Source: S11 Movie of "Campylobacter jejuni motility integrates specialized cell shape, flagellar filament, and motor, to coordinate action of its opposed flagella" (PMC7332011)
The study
The authors fluorescently label the flagella of C. jejuni, a bacterium with one flagellum at each pole, and film swimming cells at high speed to learn how the two opposed flagella are used and what cell shape and filament composition contribute.

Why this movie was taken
It belongs to the part testing cell shape. The cells are a Δpgp1 mutant, lacking a peptidoglycan-processing enzyme needed for the normal helical shape, so their bodies are straight. They also carry flaA S397C, a cysteine in the major flagellin that lets the filaments be labelled with DyLight 488 maleimide (green). Cell bodies are stained with the membrane dye FM 4-64 (red). This set of experiments used high-viscosity (methylcellulose) medium; the exact concentration for this movie is not stated. Single two-colour view by fluorescence microscopy, 400 frames per second (2.5 ms apart), 1.03 s in total; field 12.5 × 8.6 µm (65 nm per pixel). No printed clock or scale bar is visible in the frames supplied.

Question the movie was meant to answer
How do straight-bodied cells move over time, and where are their flagellar filaments relative to the cell body as they do so?

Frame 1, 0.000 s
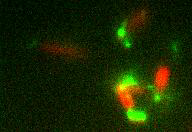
Campylobacter jejuni swims with one flagellum at each pole, a rotary motor turning a helical filament built mainly of FlaA. Two such opposed propellers should work against each other. In wild-type cells in viscous medium, the leading filament is known to wrap around the body so that both filaments push the same way, and reversal requires the two poles to exchange wrapped and unwrapped roles. Losing Pgp1 straightens the peptidoglycan-shaped body while leaving the flagella structurally normal (PMC3310789), so this experiment asks whether wrapping, unwrapping and reversal depend on the helical body.

At this instant, most of the labelled FlaA lies at or beyond the poles. The brightest cell has FlaA signal near both ends: a compact bundle off one pole, and a broad patch that overlaps the body at the other, where partial wrapping is possible but unproven. A dimmer body meets that pole at an angle, probably a second cell, which could own the broad patch. A small filament spot lies just off one pole of the neighbouring short, bright cell, though one frame cannot say whose filament it is. Another cell's filament appears as two beads, probably helical turns. The long, dim cell, about 3 µm, is visibly straight, with faint FlaA off one end. A single frame cannot show swimming direction or motor rotation.

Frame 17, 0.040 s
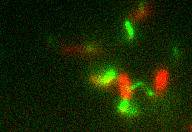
The long cell is swimming, so a straight body does not by itself stop propulsion. It covers about 1.3 µm in 40 ms (roughly 33 µm/s) with its faint FlaA filament trailing. A second FlaA patch over its front half travels with it and flickers regularly, about every 13 ms, which favours a wrapped, rotating leading filament over chance overlap, although it is too faint to resolve. The upper cell moves off more slowly, at about 12 µm/s, its trailing filament alternating between beads and a rod, as expected of a turning helix sampled at different phases.

The broad FlaA patch separates from the brightest cell together with a dim body, so it probably belonged to that second cell and was not wrapping on the bright one. A wavy FlaA arc stretches between this departing swimmer and the short cell; it is probably the swimmer's trailing filament passing beside its neighbours. The bright cell's remaining bundle swings across its pole, consistent with motor rotation, while the body tilts and advances only about 0.5 µm. The short cell stays put and may be held.

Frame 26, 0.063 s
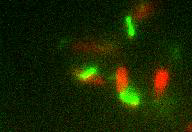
The cell that left the cluster now gives the best candidate for wrapping on a straight body. As it swims roughly 1 µm, its FlaA signal travels over the leading half, alternating between two spots and a bar slanted across the body axis, as expected from different phases of a rotating helix around the cell. Wrapping is probable but not resolved.

The wavy arc withdraws from beside the short, still-stationary cell and fades, and a faint trace is left behind the departing swimmer, as its trailing filament would be. A wrapped leader plus a trailing filament would let both poles push together.

The bright cell advances about 0.5 µm, bundle behind. Its bundle swings side to side about every 13 ms and the body tilts with it, probably torque-driven wobble. The long cell keeps its direction at about 30–35 µm/s, so no reversal is seen.

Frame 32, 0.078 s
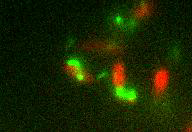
The straight-bodied swimmer that left the cluster keeps going with FlaA carried over its body, strengthening the case that Δpgp1 cells can swim with the leading filament wrapped. It covers about 0.7 µm in 15 ms (roughly 45 µm/s). The signal over its body turns from a slanted bar into two spots, then a front arc plus a spot, much as a rotating wrapped helix would project. A fainter FlaA patch behind it moves the same way, vanishing and returning at 0.075–0.078 s. This supports a trailing filament whose turns pass in and out of focus, though its link to the rear pole is not visible.

The bright cell's bundle swings across its rear pole and back in about 13–15 ms while the body tilts and straightens, again fitting torque-driven wobble; the cell advances about 0.35 µm. The long cell holds its course at about 30–35 µm/s, so neither mover reverses. The upper cell's filament changes from a rod to a bead with haze, probably one phase of its rotation rather than wrapping.

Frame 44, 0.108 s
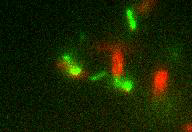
The rotating filaments now keep a visible rhythm, and the straight swimmer carrying FlaA over its body remains the best case of wrapping. Its signal goes from a front bar to a mid-body bar to two spots, twice in 30 ms. That rearward shift fits a helical wave running from the leading toward the rear pole, which would push the cell forward. The cycle, roughly 15 ms, is of the order expected of a flagellar motor slowed by load. The fainter trailing filament fades and returns as a rod just behind the rear pole, strengthening its link to this cell. Yet the cell covers only about 0.5 µm, under half its earlier speed, perhaps because the trailing filament is pushing less, or because motion out of the focal plane reduces its apparent progress.

The bright cell's bundle and body also swing together about every 15 ms as it advances roughly 0.7 µm, bundle still behind. The long cell continues without reversing, though a little more slowly, at about 25–30 µm/s, with FlaA still carried over its front half. The upper cell's filament alternates between bead and rod roughly every 24 ms, as a steadily turning helix would.

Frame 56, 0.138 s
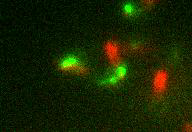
The straight swimmer with FlaA over its body has stalled although that filament keeps turning. Its signal cycles between bars and spots about every 12 ms, slightly faster than while swimming, yet the body makes only about 0.2 µm of net progress in 30 ms. Its trailing filament fades from a rod behind the rear pole to a faint spot, then is almost lost by about 0.128 s, with no clear fast cycling. Loss of thrust from that rear filament, perhaps as its motor slows or changes direction, would explain a stall while the wrapped filament still spins; movement out of the focal plane could also contribute. Neither unwrapping nor backward swimming is visible, so I would not call it a reversal.

By contrast, the bright cell advances about 0.8 µm, holding roughly 25 µm/s with its filament trailing. Its bundle swings across the rear pole every 15–18 ms while the body tilts and looks shorter, as three-dimensional wobble would produce. At 0.138 s a thin wave runs on from this bundle toward the stalled swimmer; it is probably the swimmer's own trailing filament, overlapping the bundle. The dim long cell passes the bright cell's leading end at about 28 µm/s on an unchanged course, so a straight body still permits sustained swimming.

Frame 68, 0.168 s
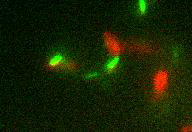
The stall was only a pause: the straight swimmer with FlaA over its body resumes in the same direction, advancing about 0.7 µm, mostly after 0.148 s (near 35 µm/s). Its body-associated FlaA keeps a roughly 15 ms bar-to-two-spots cycle through pause and restart, so the probable wrapped filament kept its configuration and no reversal occurred. A FlaA rod becomes clear again behind its rear pole from 0.158 s, as the thin wave beside the bright cell stays behind when that cell's bundle swings away. Progress and a visible rear filament therefore return together, fitting thrust from the trailing flagellum.

The bright cell advances about 0.6 µm, its bundle and body still tilting together every 15–18 ms. A faint FlaA spot passes its leading pole, moving the way the long cell does and in line with that cell's earlier track, so it is probably the long cell's trailing filament. The dim long cell keeps swimming, more slowly at roughly 20–25 µm/s, with FlaA over its front half moving with it.

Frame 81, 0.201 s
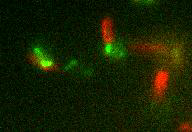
The two clearest straight-bodied swimmers now move steadily with filaments in different places, and neither reverses. The swimmer with FlaA over its body holds about 30 µm/s, covering roughly 1 µm. Its body signal passes from a bar to two spots, back to a bar, then to two joined spots, as a wrapped helix turning with the motor would project. The fainter filament follows the rear pole at a similar speed, with waves running away from the body, and ends as two short segments in line, probably successive helical turns. This strengthens its assignment as the trailing flagellum and supports thrust from both poles.

The bright cell also advances about 0.9 µm. Its trailing filament swings across the rear pole about every 18 ms and the body tilts with it, fitting counter-rotation wobble. No wrapped filament is visible on it.

The long cell carries on at about 25 µm/s, covering roughly 0.8 µm. FlaA still overlaps its front half, as it has since the start, and travels with it; a wrapped leader remains likely, although a broad haze of separate FlaA is now building up just ahead. The short bright cell stays put.

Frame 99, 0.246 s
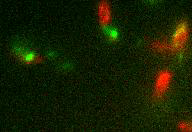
Both clear straight-bodied swimmers keep going without reversing, each at about 27 µm/s. On the swimmer with FlaA over its body, the signal runs from haze plus a spot, to a front bar, to a mid-body bar, and completes this cycle twice in 45 ms, slower than the 12–15 ms cycle seen around the stall. Its trailing filament alternates between two segments and one and once shows as an arched wave, probably successive helical turns. Both filaments still turn with waves running rearward, consistent with joint thrust, but not clearly in step, as expected of two separate motors. The wrapped filament's apparent rate also includes rotation of the body it surrounds, which a straight, unmarked body does not show.

The bright cell's single visible bundle still swings across its rear pole about every 15–17 ms, with the body tilting oppositely, as counter-rotation would produce.

The long cell advances about 1.1 µm, its faint trailing FlaA spot now clear of the bright cell. The haze at its front resolves partly into a second, angled body carrying FlaA, itself a wrapping candidate. That neighbour confuses the signal here, but it arrives too late to explain the FlaA that has travelled over the long cell's front half from the first frames.

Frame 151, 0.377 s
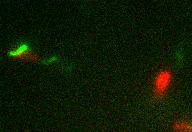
The straight swimmer with FlaA over its body now stops and backs up, the first reversal here, and its two filaments do not behave alike. It advances about 1 µm until about 0.312 s and then hardly moves until about 0.355 s. As it slows and pauses, the body-associated FlaA speeds up to a bar-to-spots cycle of about 12 ms, its waves still running rearward, while the trailing filament almost stops, holding nearly the same arched shape for several frames and then changing only slowly. So the trailing motor probably slows or switches first, and the wrapped filament's spin alone barely drives the cell.

From about 0.357 s the body retreats roughly 0.6 µm along its incoming path at about 35 µm/s. The unwrapped filament now turns fast again with waves running toward the body, as a reversed motor would produce, whereas the body-associated FlaA freezes as a slanted bar over the half that used to lead. The filaments have not exchanged places.

The bright cell leaves at about 20 µm/s, bundle behind; the long cell leaves at about 35 µm/s. The angled neighbour also swims off, carrying FlaA on its body. The FlaA haze beside the stationary short cell remains, so it probably belongs to that cell.

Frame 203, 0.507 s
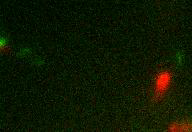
The straight swimmer backs up in a full run, then turns forward again, without exchanging its filament roles. It retreats about 1.5 µm at 36 µm/s until about 0.420 s, then runs roughly 3 µm in the original direction at about 35 µm/s, its body leaving the field. A round trip this fast is hard to explain by drift. The unwrapped filament reports the switch directly: its waves, cycling about every 12 ms, run toward the body while the cell backs and away from it, about every 11 ms, once the cell moves forward, the change coming at the turn itself. That is what reversal of its motor should do.

FlaA stays over the same half throughout, but it does not mirror this. During backing it remains an almost fixed slanted bar, so it probably adds little thrust and the unwrapped filament, now in front, does most of the pulling. On the forward run it turns again, about every 20 ms, yet through the phases in the opposite order to the earlier forward runs, with waves toward the leading pole. Its motor may still be running in the reversed sense, or the filament may be carried round by the counter-rotating body. Either way, the two flagella do not simply switch as a pair. Failure to unwrap fits a role for the helical body in unwrapping, although one cell cannot prove it. The short cell remains stationary.

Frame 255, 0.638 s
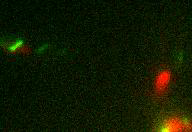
The straight swimmer reverses a third time, again without visibly unwrapping its body-associated flagellum. Its trailing filament follows it to the edge and is almost gone by about 0.550 s, then FlaA reappears at the same place from about 0.560 s and moves back in along the same path. The body follows from 0.595 s, backing about 1.5 µm by 0.638 s (near 35 µm/s), as fast as its forward run. The body was out of view at the turn, so this is almost certainly, rather than provably, the same cell.

The arrangement matches: the bright FlaA bar crosses the half away from the new direction of travel, while the fainter unwrapped filament points ahead in one or two segments, its waves running toward the body as in the first reverse run. The bar itself again keeps nearly the same slant as the cell moves. A wild-type reversal would be expected to exchange the two roles. Here the unwrapped motor has probably reversed and draws the cell along, leaving the wrapped filament in place, so the case that a straight body hinders unwrapping strengthens, still from one cell.

The short cell remains stationary with FlaA beside it. Another body with shifting FlaA enters below it, too cropped to tell wrapping from overlap.

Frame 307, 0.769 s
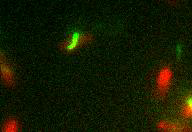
The straight swimmer sustains its reverse run with its filaments still in the old arrangement. Over this interval it travels about 3.8 µm at a fairly steady 29 µm/s, so this is no brief backing twitch, and keeping its wrapped configuration does not stop it covering ground. FlaA stays over the rear and middle of the body but hardly turns: it is a slanted bar until about 0.69 s, two spots until about 0.73 s, then a bar again, one slow change in roughly 0.1 s where forward swimming gave a cycle every 12–25 ms. The fainter filament, by contrast, keeps flickering ahead of the leading pole about every 15 ms with waves running toward the body, and is not seen folding back over it.

The backing is therefore probably powered mainly by the unwrapped flagellum pulling from in front. The wrapped filament may be pressed against the straight body and locked to it, or its own rotation may be nearly cancelled by that of the body. Even 130 ms in this state has not visibly unwrapped it, so the blocked exchange looks persistent rather than slow, though still in one cell.

The cropped signal below the short cell resolves into two bodies; one moves off at roughly 15 µm/s with FlaA over its leading part, a wrapping candidate. The short cell shifts only about 0.2 µm.

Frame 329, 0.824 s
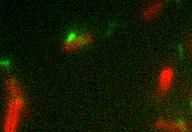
The straight swimmer reverses a fourth time, again with no visible exchange of filament roles. It slows after about 0.791 s, having gained roughly 0.6 µm, and turns at about 0.80 s, retracing that distance at about 35 µm/s. This run is short, so it could still prove a brief excursion. The faint filament stays off the opposite pole, now trailing, and its waves flip at the turn from running toward the body to running away from it, as a reversing motor would make them. FlaA stays over the same half of the body, now leading again. It holds its slanted bar through the turn until about 0.816 s, then shrinks to a bright spot with fainter haze over the other half, so the wrapped filament follows late if its motor switched at all. Reversing the unwrapped motor is probably enough to turn the cell this quickly, because no filament has to unwrap first. The repeated failure to unwrap still rests on one cell.

A second wrapping candidate enters at about 25 µm/s, with FlaA flickering over its body and a separate spot intermittently behind its rear pole. It meets another body advancing the opposite way, so their bent outline is two cells, not a curved one. The short cell stays put.

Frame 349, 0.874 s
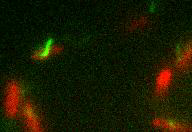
The straight swimmer's fourth turn becomes a sustained run, settling my doubt that it was a brief excursion. It covers about 2 µm in 50 ms (near 40 µm/s), with the same half leading. FlaA still crosses the front and middle of the body, passing from a spot to a slanted bar, to two spots, then to a bar again in about 25 ms. The bar reaches beyond the body's flank, so the filament probably turns as a loose helix around the straight body rather than lying flat on it. The faint filament reappears behind the trailing pole. The wrapped filament has thus kept its role through both directions, probably still unable to unwrap.

The two opposing cells slide past each other. The wrapping candidate moves off at roughly 40 µm/s, its separate FlaA spot following and a second patch on its body, supporting a trailing plus a possibly wrapped flagellum. The other advances at about 20 µm/s, with FlaA appearing behind it. The short cell barely moves.

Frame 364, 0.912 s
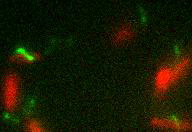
The straight swimmer keeps its restored direction, covering about 1.4 µm in 38 ms (near 40 µm/s), with its FlaA arrangement unchanged. The body-associated filament passes from a slanted bar to a shallow arc, then to a bar of opposite slant, and repeats the same order after about 25 ms, as a loose helix turning around the body would; the phases again come in the order seen in the first forward runs. The fainter filament keeps trailing as short oblique segments that change faster, about every 16 ms. Waves run rearward on both, so both flagella probably push again, and neither wrapping nor unwrapping is visible.

The two cells that slid past each other are now separating, and each has a FlaA spot following its rear. One leaves at about 30 µm/s; the other slows after its first few frames and barely advances by the end. A dim cell that came in earlier swims at about 30 µm/s, its trailing filament alternating between rod and faint spot, with no FlaA visible over its body.

Another body slides up to the stationary short cell. The FlaA beside them stays put, so it probably still belongs to the short cell.

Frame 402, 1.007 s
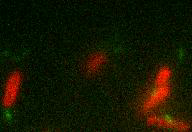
The straight swimmer leaves the field without reversing again, its two flagella still in their old roles. FlaA over its body passes from a slanted bar to one of opposite slant and back, until the body is lost at the edge by about 0.992 s, and the fainter filament trails behind at roughly 28 µm/s. So this cell changed direction four times with no visible exchange of wrapped and unwrapped poles, fitting a role for the helical body in unwrapping.

The dim cell swims on at about 27 µm/s with only a trailing filament visible, alternating between rod and faint spot as it turns. The slow cell almost halts, gaining about 0.25 µm, although its polar filament still swings and the body tilts; its motor probably runs while something holds it. Its former neighbour exits with FlaA trailing.

The body that reached the stationary short cell slides past at about 25 µm/s, so their bent outline is two cells. Faint FlaA along its flank is only weak evidence of wrapping.

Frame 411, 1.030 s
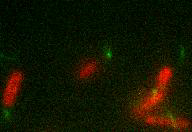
Straight Δpgp1 bodies still swim on a trailing flagellum at the end of the movie, and no further reversal or exchange of filament roles appears. The dim cell covers about 0.6 µm (near 28 µm/s). Its trailing FlaA sharpens from faint haze to a rod, then a spot, while the body tilts and swings back, as counter-rotation to a turning helix would produce. A faint FlaA arc slips out at the edge, probably the departing swimmer's trailing filament.

The slow cell is now almost stationary, yet its polar filament swings between spot and oblique streak about every 8–9 ms (near 115 turns per second), so its motor still turns fast and the cell is probably held.

The body passing the short cell advances about 0.5 µm. FlaA on its flank stays nearly in place meanwhile, and so slips rearward along the body, as turns of a wrapped rotating filament would. Because FlaA also travelled along with this body earlier, wrapping on it is possible, though overlap with the short cell's signal cannot be excluded. On the nearly stationary cell below, FlaA alternates between a flank spot and a slanted bar across mid-body, another possible wrapped filament with the same caveat.

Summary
*C. jejuni* rotates a helical FlaA filament at each pole. In wild-type cells, the leading filament is known to wrap around the body so that both filaments push together, and reversal exchanges the two roles. Here, straight Δpgp1 cells swim at about 20–45 µm/s. The most informative cell leaves a cluster by 0.063 s with FlaA over its leading half, cycling between bars and spots as a turning wrapped helix would project, and a fainter filament trailing. It stalls near 0.138 s, then resumes. It pauses from about 0.312 s, backs up from about 0.357 s, turns forward at 0.420 s and leaves view. Almost certainly the same cell re-enters backing at 0.560–0.595 s, turns forward at about 0.80 s and exits by 0.992 s. Through all four turns FlaA stays over the same half. At the two turns seen from start to finish, the waves on the unwrapped filament flip with the direction of travel, so its motor probably reversed. The wrapped filament does not mirror it: it turns while the cell pauses and hardly turns while it backs. Other cells swim with only a trailing filament visible, their bodies tilting against its rotation, and none visibly reverses.

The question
Straight-bodied cells swim in sustained runs. In one cell, one filament is probably wrapped on the body and the other extends from the opposite pole; a long cell probably carries a fainter version of the same arrangement (0.040–0.168 s). The first cell moves back and forth while keeping it: wrapped half leading at 0.108 s, trailing during the reverse runs (0.357–0.420 and 0.595–0.80 s), and leading again at 0.824–0.874 s. Other swimmers carry a filament only visibly behind them (bright cell, 0.108 s; dim cell, 1.030 s). The movie answers partly. Positions and reversals are clear in one cell, but wrapping is inferred from projections, one turn occurs out of view, and there is no wild-type cell in this recording. A companion wild-type recording does show the filaments exchanging roles at a turn, so blocked unwrapping is supported rather than proven.

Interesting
1. The non-exchanging cell backs nearly as fast as it advances (30–37 against 30–43 µm/s) while its wrapped filament is almost frozen, one slow change in about 0.1 s, and its unwrapped filament cycles about every 12–16 ms. Backing is therefore probably a pull by the unwrapped flagellum, with the wrapped one jammed against the straight body or its spin cancelled by body rotation. I am confident of the difference in rates and less so of the cause. Marking the body to read its rotation, or cells with only the wrapped flagellum, would test this.

2. In both pauses (about 0.11–0.15 and 0.31–0.355 s) the wrapped filament speeds up to a cycle of about 12 ms while the trailing one fades or slows. In the second, the trailing filament then restarts in reverse. The trailing motor may switch first, and wrapped thrust alone may be too weak to move the cell. The study's other recording of this mutant is described as run-pause-run rather than run-reverse-run, which fits pauses of this kind. My confidence is moderate for the second pause and low for the first, where the filament is faint. In the forward run at 0.425–0.507 s the wrapped filament even turns in the opposite apparent sense, another sign that the two motors need not switch together. Tracking both motors in three dimensions, or cheY mutants that do not switch, would test it.

3. Several cells, including the bright one, swim at 20–30 µm/s with no wrapped filament visible. They may have lost a flagellum, be newly divided, or carry a dim leading filament; Δpgp1 cells show no obvious flagellar defects by electron microscopy and only a slight loss of spreading in soft agar (PMC3310789). I am confident of the pattern but unsure of the cause. Electron microscopy of the same preparation, or brighter labelling with speeds sorted by flagellar number, would tell.

